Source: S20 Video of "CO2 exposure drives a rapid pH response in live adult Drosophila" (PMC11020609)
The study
The authors image a pH sensor through the belly cuticle of living, intact adult female Drosophila while giving a pulse of CO2, and compare control flies with Idgf-null flies, which lack the Imaginal disc growth factors (chitinase-like proteins).

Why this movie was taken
It is one of the Idgf-null recordings, showing an egg chamber in the ovary. The fly carries tpHusion, a membrane-tethered sensor expressed in all cells: superecliptic pHluorin (green, brighter at higher pH) fused to FusionRed (magenta, relatively insensitive to pH). The two channels are merged in one panel. The yellow outline marks main-body follicle cells, where the average intensity of each channel was measured. 100% CO2 is turned on at 1 min and off at 2 min. Muscle peristalsis can move the egg chamber. One frame every 15 s for 10 min; clock printed as min:sec. Scale bar 50 µm.

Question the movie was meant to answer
Does intracellular pH in the follicle cells change during and after a one-minute CO2 pulse, and if so, how and when?

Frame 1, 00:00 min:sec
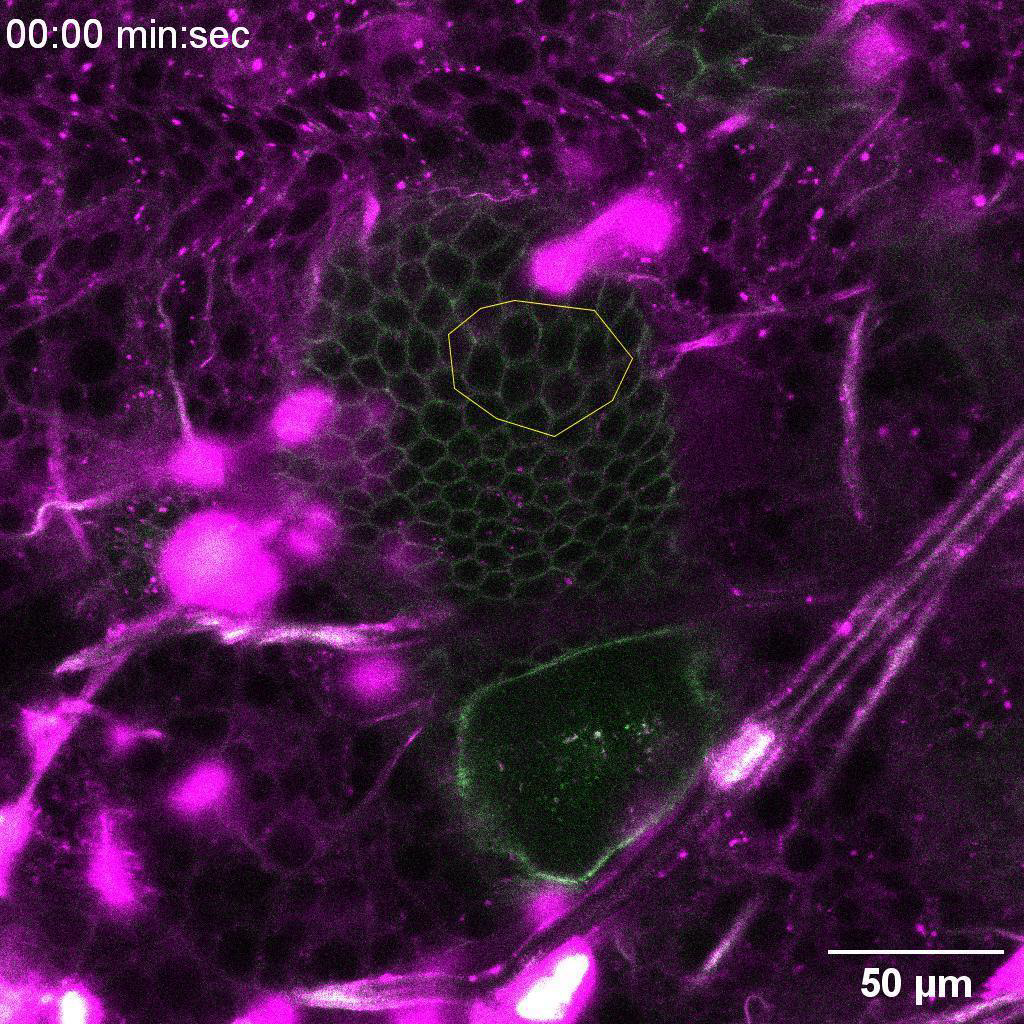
The follicle cells form a one-cell-thick epithelium around a developing egg chamber, where they support the germline and later secrete eggshell. Here they sit inside an intact fly, among tissue that is probably fat body, with its many dark, droplet-like inclusions, and fibres that are probably muscle. tpHusion traces the follicle cells' membranes as a closely fitted polygonal mesh, and the outlined main-body cells are larger than many of their neighbours. Beyond a narrow strand-like band crossing the chamber lies a large membrane-bound compartment with bright grains, probably a nurse cell of the same egg chamber.

Cells normally hold cytosolic pH steady through buffering, metabolism and membrane transport of protons and bicarbonate. CO2 can reach tissues through the tracheae, cross membranes and hydrate to bicarbonate and protons, a reaction carbonic anhydrase speeds up. The pulse therefore tests how far the cells acidify and how they recover, here without Idgfs. Acidification should dim pHluorin relative to FusionRed.

The fly is now at its pre-CO2 baseline. In the follicle cells pHluorin is about as bright as FusionRed, whereas much of the surrounding tissue is dominated by FusionRed. This is compatible with a higher resting pH in the follicle cells, but tissues may differ in sensor processing, the merge is uncalibrated, and the Idgf-null chromosome carries a dsRed marker that may light some of the brightest bodies. Each cell's change from its own baseline will be more informative than comparison between tissues.

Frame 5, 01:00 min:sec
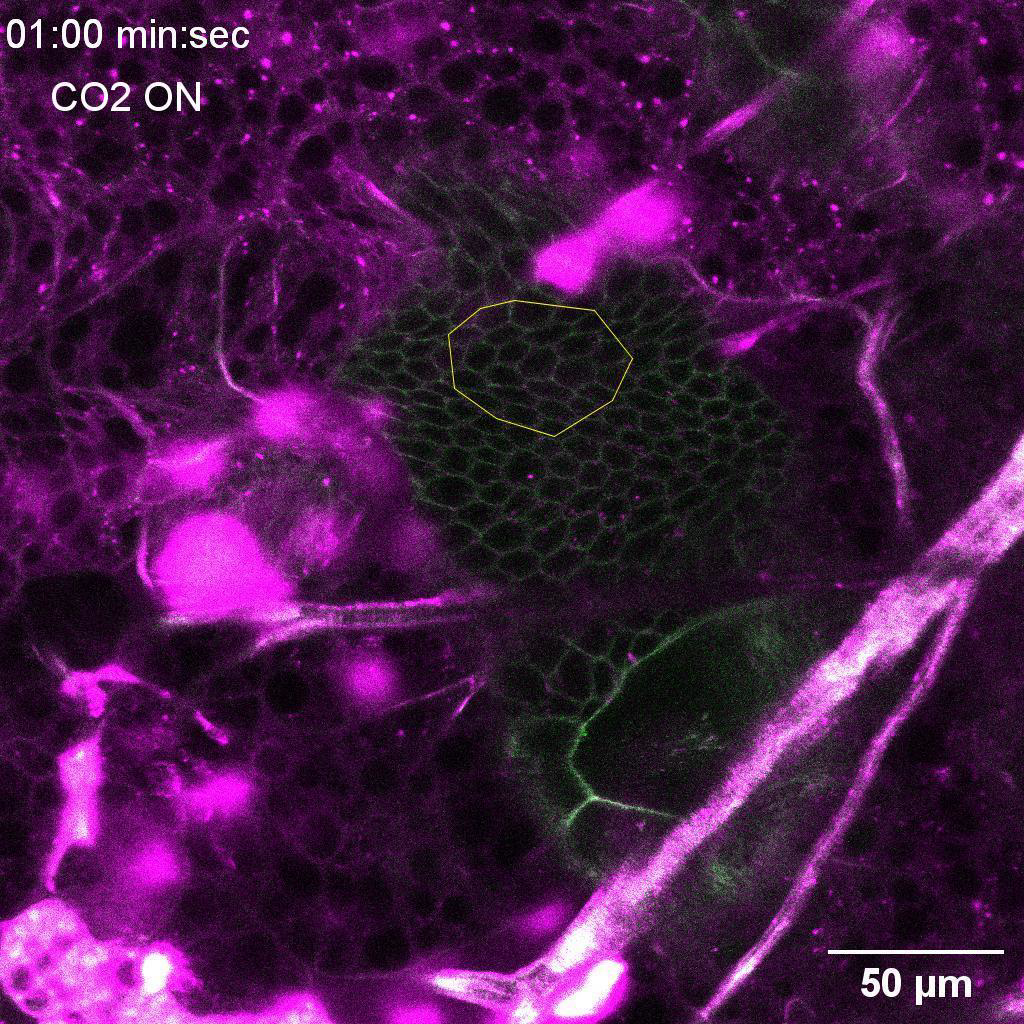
Before the gas can act, the follicle cells hold a nearly steady baseline: the pHluorin-to-FusionRed ratio in the outline stays between 0.91 and 0.97. That fits ongoing pH homeostasis without Idgfs. At 1:00 the CO2 has only just been switched on and the ratio is unchanged from 0:45, so no acidification can be claimed yet.

The larger event is mechanical. Movement already grows between 0:30 and 0:45 and peaks by 1:00, displacing the egg chamber and nearby muscle-like fibres. Muscle contraction is the likely cause, and because it began before the gas was switched on, a startle response to CO2 need not be invoked. The slender strands of the bundle beside the chamber give way to one broad, bright bundle, through shortening, a shift into focus, or both. Beyond the band, straight bright membranes now meet at a three-way junction beside a few follicle cells, as nurse cells do at the germline end of an egg chamber; this is probably the nurse-cell end of the same chamber.

Smaller, somewhat flattened cell profiles now fill the outline, so it does not define one stable set of cells. Small intensity changes across this jump may reflect position rather than pH.

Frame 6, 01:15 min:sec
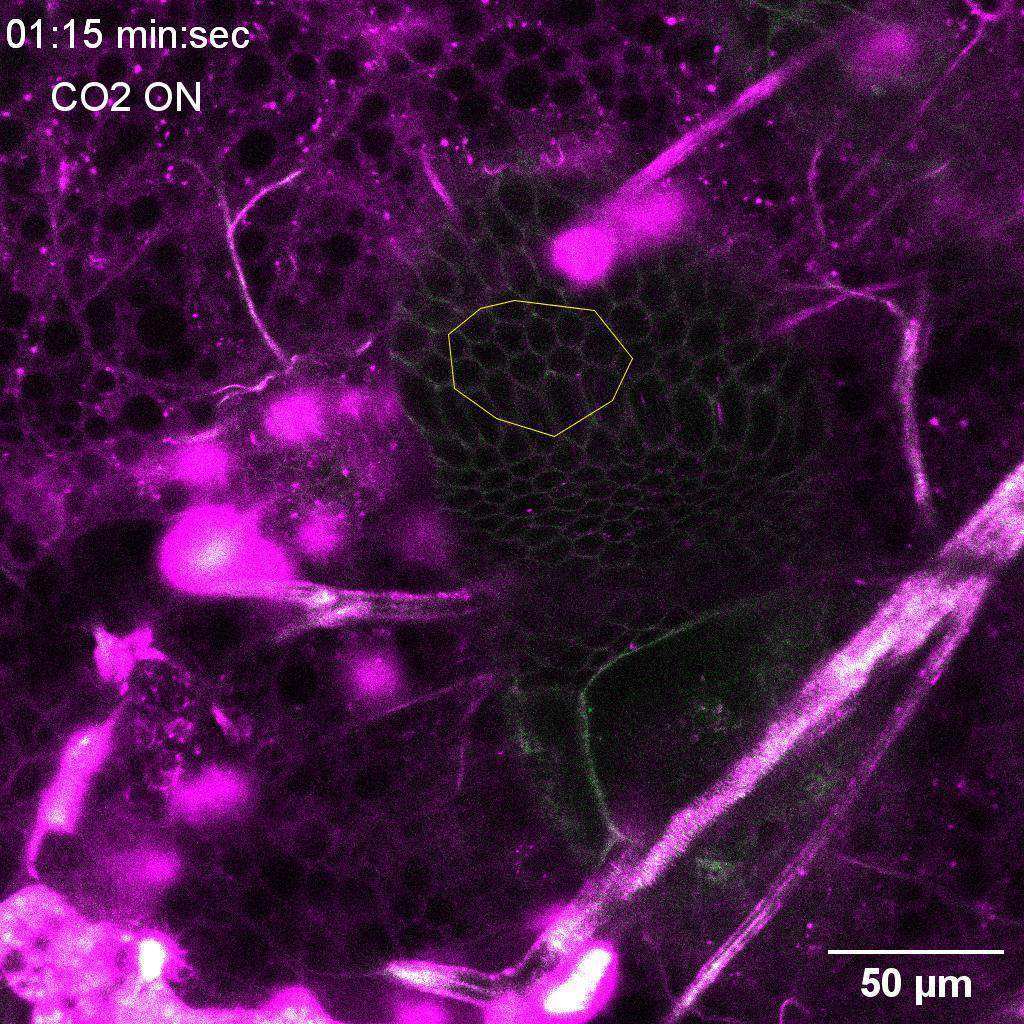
The follicle cells are probably starting to acidify, within about 15 s of the CO2 being switched on. Their membrane mesh loses about a quarter of its pHluorin signal while FusionRed falls by only about 7%, and the change spans the whole epithelium, not just the outline. The nurse-cell border beyond the band fades too: it still looks pHluorin-rich because it started brighter, but its balance has shifted by a similar proportion. A shift this broad fits CO2 crossing membranes and hydrating faster than buffering and acid export can compensate. The nearly preserved FusionRed makes a general loss of light unlikely; the muscle-like fibres also stay bright, but their pH cannot be judged by eye.

The tissue is still moving: the chamber and fibres have shifted again, probably through muscle contraction. Larger cells now occupy the outline, beside elongated profiles and above a more compressed band. Deformation, tilt and a change of focal plane could all contribute, so the exact size of the pH drop remains uncertain.

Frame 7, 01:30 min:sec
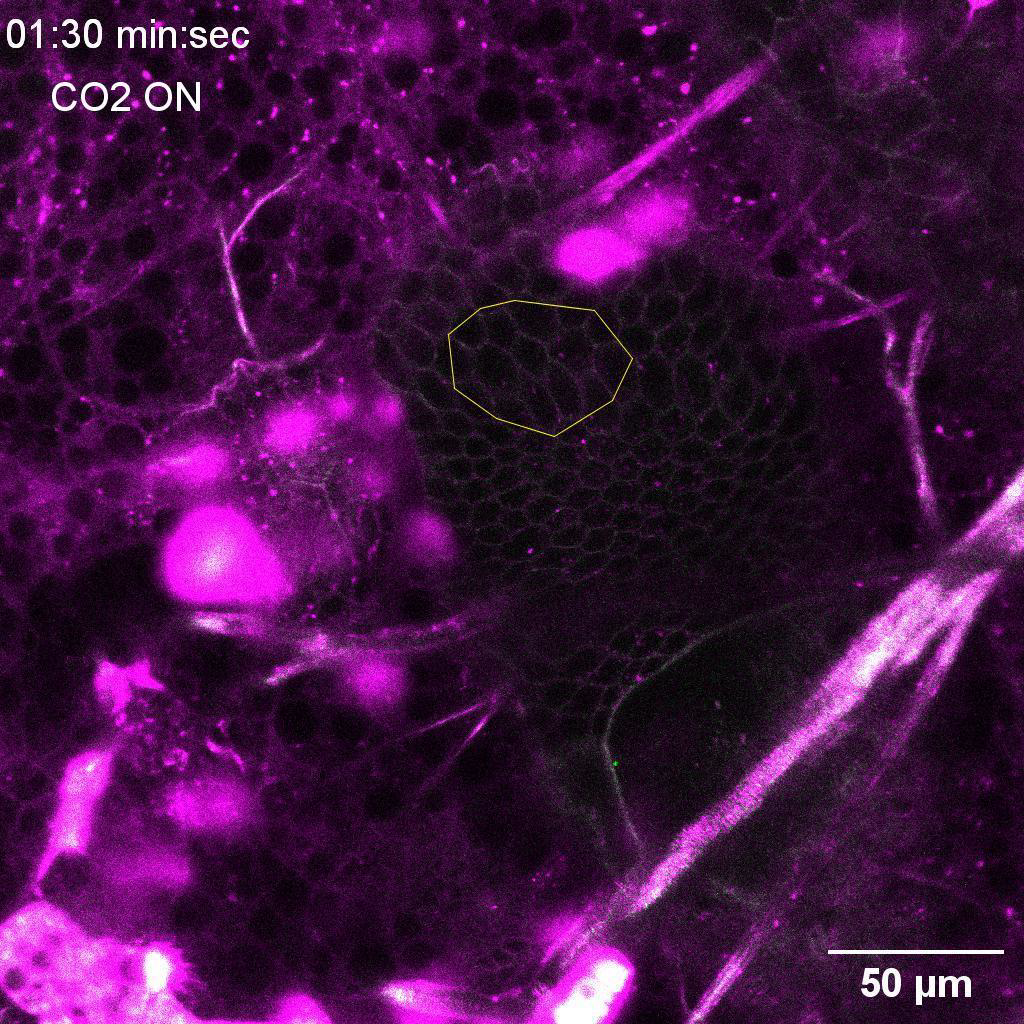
The follicle cells appear to be acidifying further as CO2 continues to enter, so acid production is still outpacing buffering and export 30 s into the pulse. Their tpHusion mesh now looks grey to faintly FusionRed-dominated, both inside and outside the outline: the pHluorin-to-FusionRed ratio in the outline is about 40% below its value at 1:00, almost entirely through pHluorin loss. FusionRed puncta and cell borders remain visible, which argues against simple loss of focus.

The nurse-cell border beyond the band has become dim and FusionRed-tinted, its ratio now less than half its baseline, and the patchy pHluorin signal beside it has largely faded. The germline therefore acidifies along with the follicle cells, at least as deeply by this point, as expected of a gas that crosses membranes freely; the border has also moved, so a precise comparison is not possible.

Muscle-like fibres continue to shift and the chamber moves with them. The follicle cells that were compressed below the outline now look more evenly spaced, probably through passive deformation or tilt rather than a pH-driven shape change.

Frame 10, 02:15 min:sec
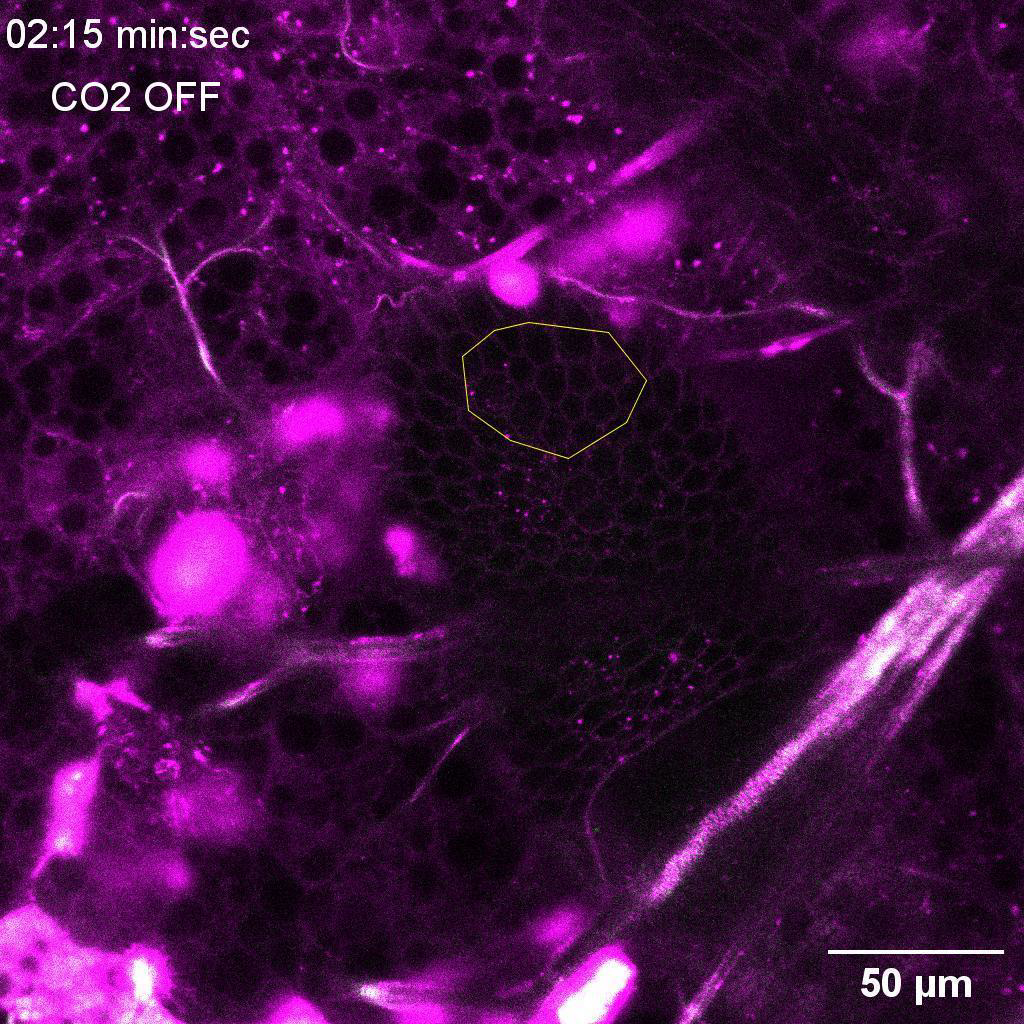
The follicle cells are at their most acidic, with no clear recovery 15 s after the gas is turned off. The pHluorin-to-FusionRed ratio in the outline drops from 0.55 at 1:30 to 0.42, 0.35 and then 0.33 at 2:15, about 36% of baseline, while FusionRed has lost only about a tenth. The steps shrink and the wider mesh is already flat from 2:00, so the fall is levelling off. Dissolved CO2 has probably not yet cleared, so acid export and buffering cannot restore pH. The nurse-cell border beyond the band has also turned FusionRed-dominated.

More FusionRed puncta stand out in the epithelium from 1:45, on both sides of the band. They are probably acidic endolysosomes, where pHluorin is quenched but FusionRed persists, brought into view by a focal shift rather than newly formed.

After one more displacement by 1:45, the tissue moves less. CO2 is reported to block glutamate receptors at fly neuromuscular junctions (PMC4609961), but ovarian sheath muscle also contracts spontaneously and irregularly in isolated ovaries (PMC1526757), and a pause in that rhythm would look the same. The outline is repositioned at 2:00 and slightly again at 2:15.

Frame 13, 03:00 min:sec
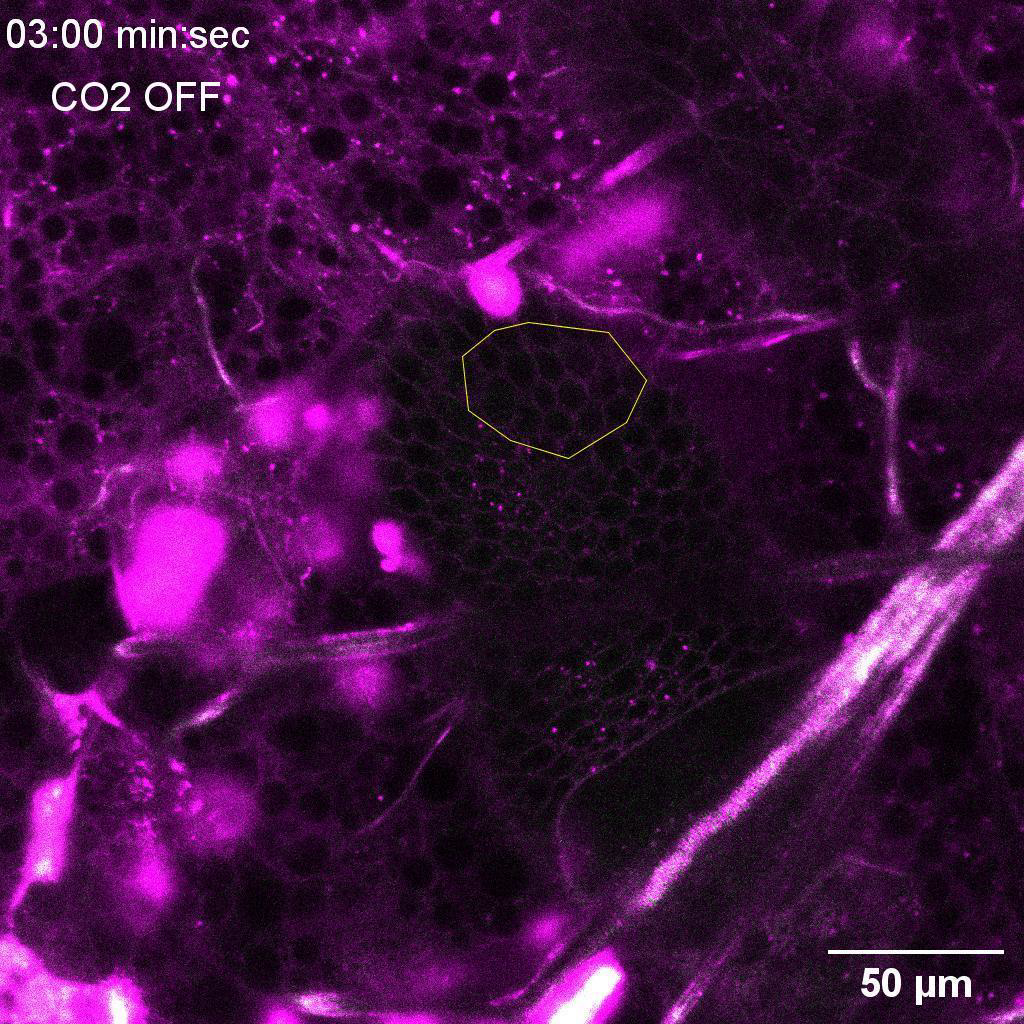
The follicle cells have begun to recover, slowly: the pHluorin-to-FusionRed ratio in the outline turns upward by 2:30 and reaches 0.44 by 3:00, a full minute after the CO2 was turned off. That is only about a fifth of the lost ground, so the mesh still looks grey at best, inside and outside the outline and beyond the band. The nurse-cell border also looks less FusionRed-dominated. A gain shared by follicle cells and germline fits CO2 leaving the tissue, which reverses hydration and consumes protons, with acid export perhaps contributing. FusionRed barely changes meanwhile, so a focal shift is unlikely to explain the trend. The ratio is still about half of baseline.

The chamber and muscle-like fibres drift slowly, most noticeably between 2:45 and 3:00, without the abrupt jumps seen earlier. Strong peristalsis has therefore not visibly resumed, though this could be residual CO2 suppression or an ordinary quiet period.

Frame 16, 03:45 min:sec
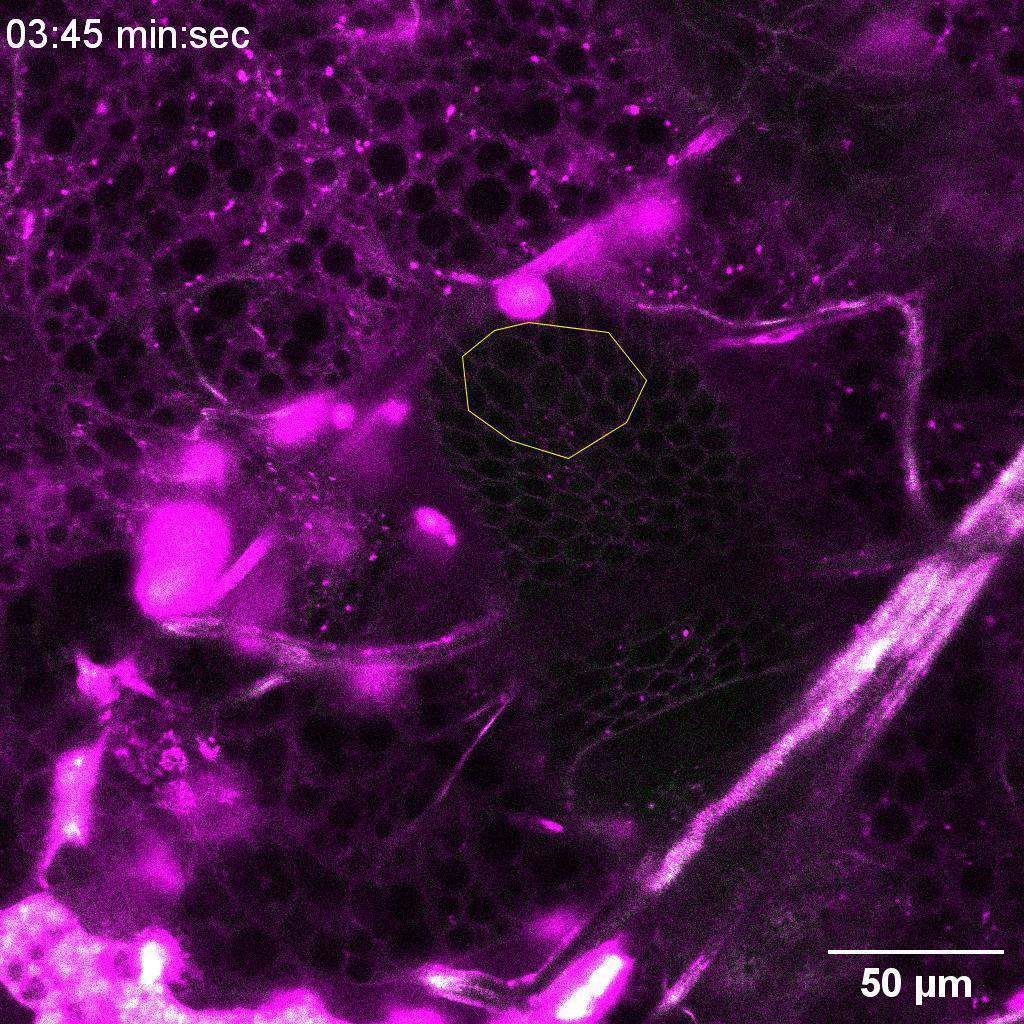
The follicle cells are continuing to regain pH, slowly: by 3:45, 1 min 45 s after the gas was turned off, their tpHusion mesh has gone from grey to a faint pHluorin tint, most clearly below and beside the outline. The pHluorin-to-FusionRed ratio in the outline is about 60% of baseline, so somewhat more than a third of the drop has been reversed. The follicle cells and nurse-cell border beyond the band also look less FusionRed-dominated. This shared trend strengthens the case for recovery, probably through CO2 leaving the tissue and reversing hydration, though acid export may add to it.

Movement picks up again, with little at 3:15 but clear shifts by 3:30 and 3:45. The chamber slides under a stationary outline, and a muscle-like fibre beside it bows. Peristalsis may be returning as CO2 suppression wears off, but passive drag would look similar. Fewer FusionRed puncta are visible in the follicle epithelium, which supports the earlier view that focal plane governs their appearance.

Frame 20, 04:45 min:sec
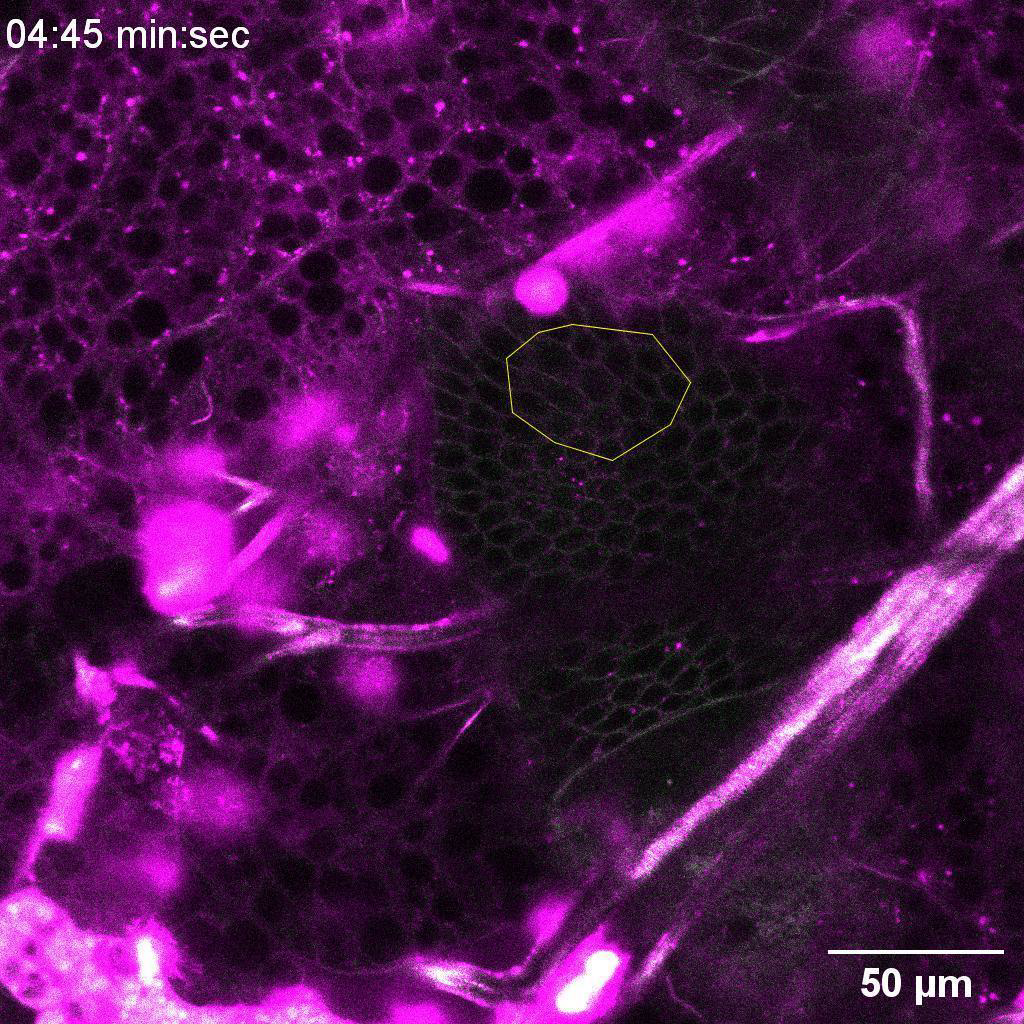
The follicle cells keep regaining pH, gradually rather than in a rebound. Their tpHusion mesh carries a clearer pHluorin tint by 4:45, shared by the follicle cells and nurse-cell border beyond the band. The pHluorin-to-FusionRed ratio in the outline is now about 70% of baseline: nearly three minutes after CO2 was turned off, just over half of the drop has been reversed. CO2 washout, probably slowed by the gas stored in tissue and haemolymph as dissolved CO2 and bicarbonate, could set this pace, as could slow acid export. Two control flies filmed the same way took about as long to regain half of their drop, so this pace need not reflect the loss of Idgfs.

Mechanical activity continues. The muscle-like fibre that was bowed at 3:45 straightens by about 4:15 to 4:30, as if tension had returned, which modestly favours resumed contraction over passive drag. More of the epithelium comes into focus from 4:30, probably because the chamber tilts or flattens, so part of the gain in brightness could be focal. The outline is repositioned at 4:15, so it may not cover the same cells throughout.

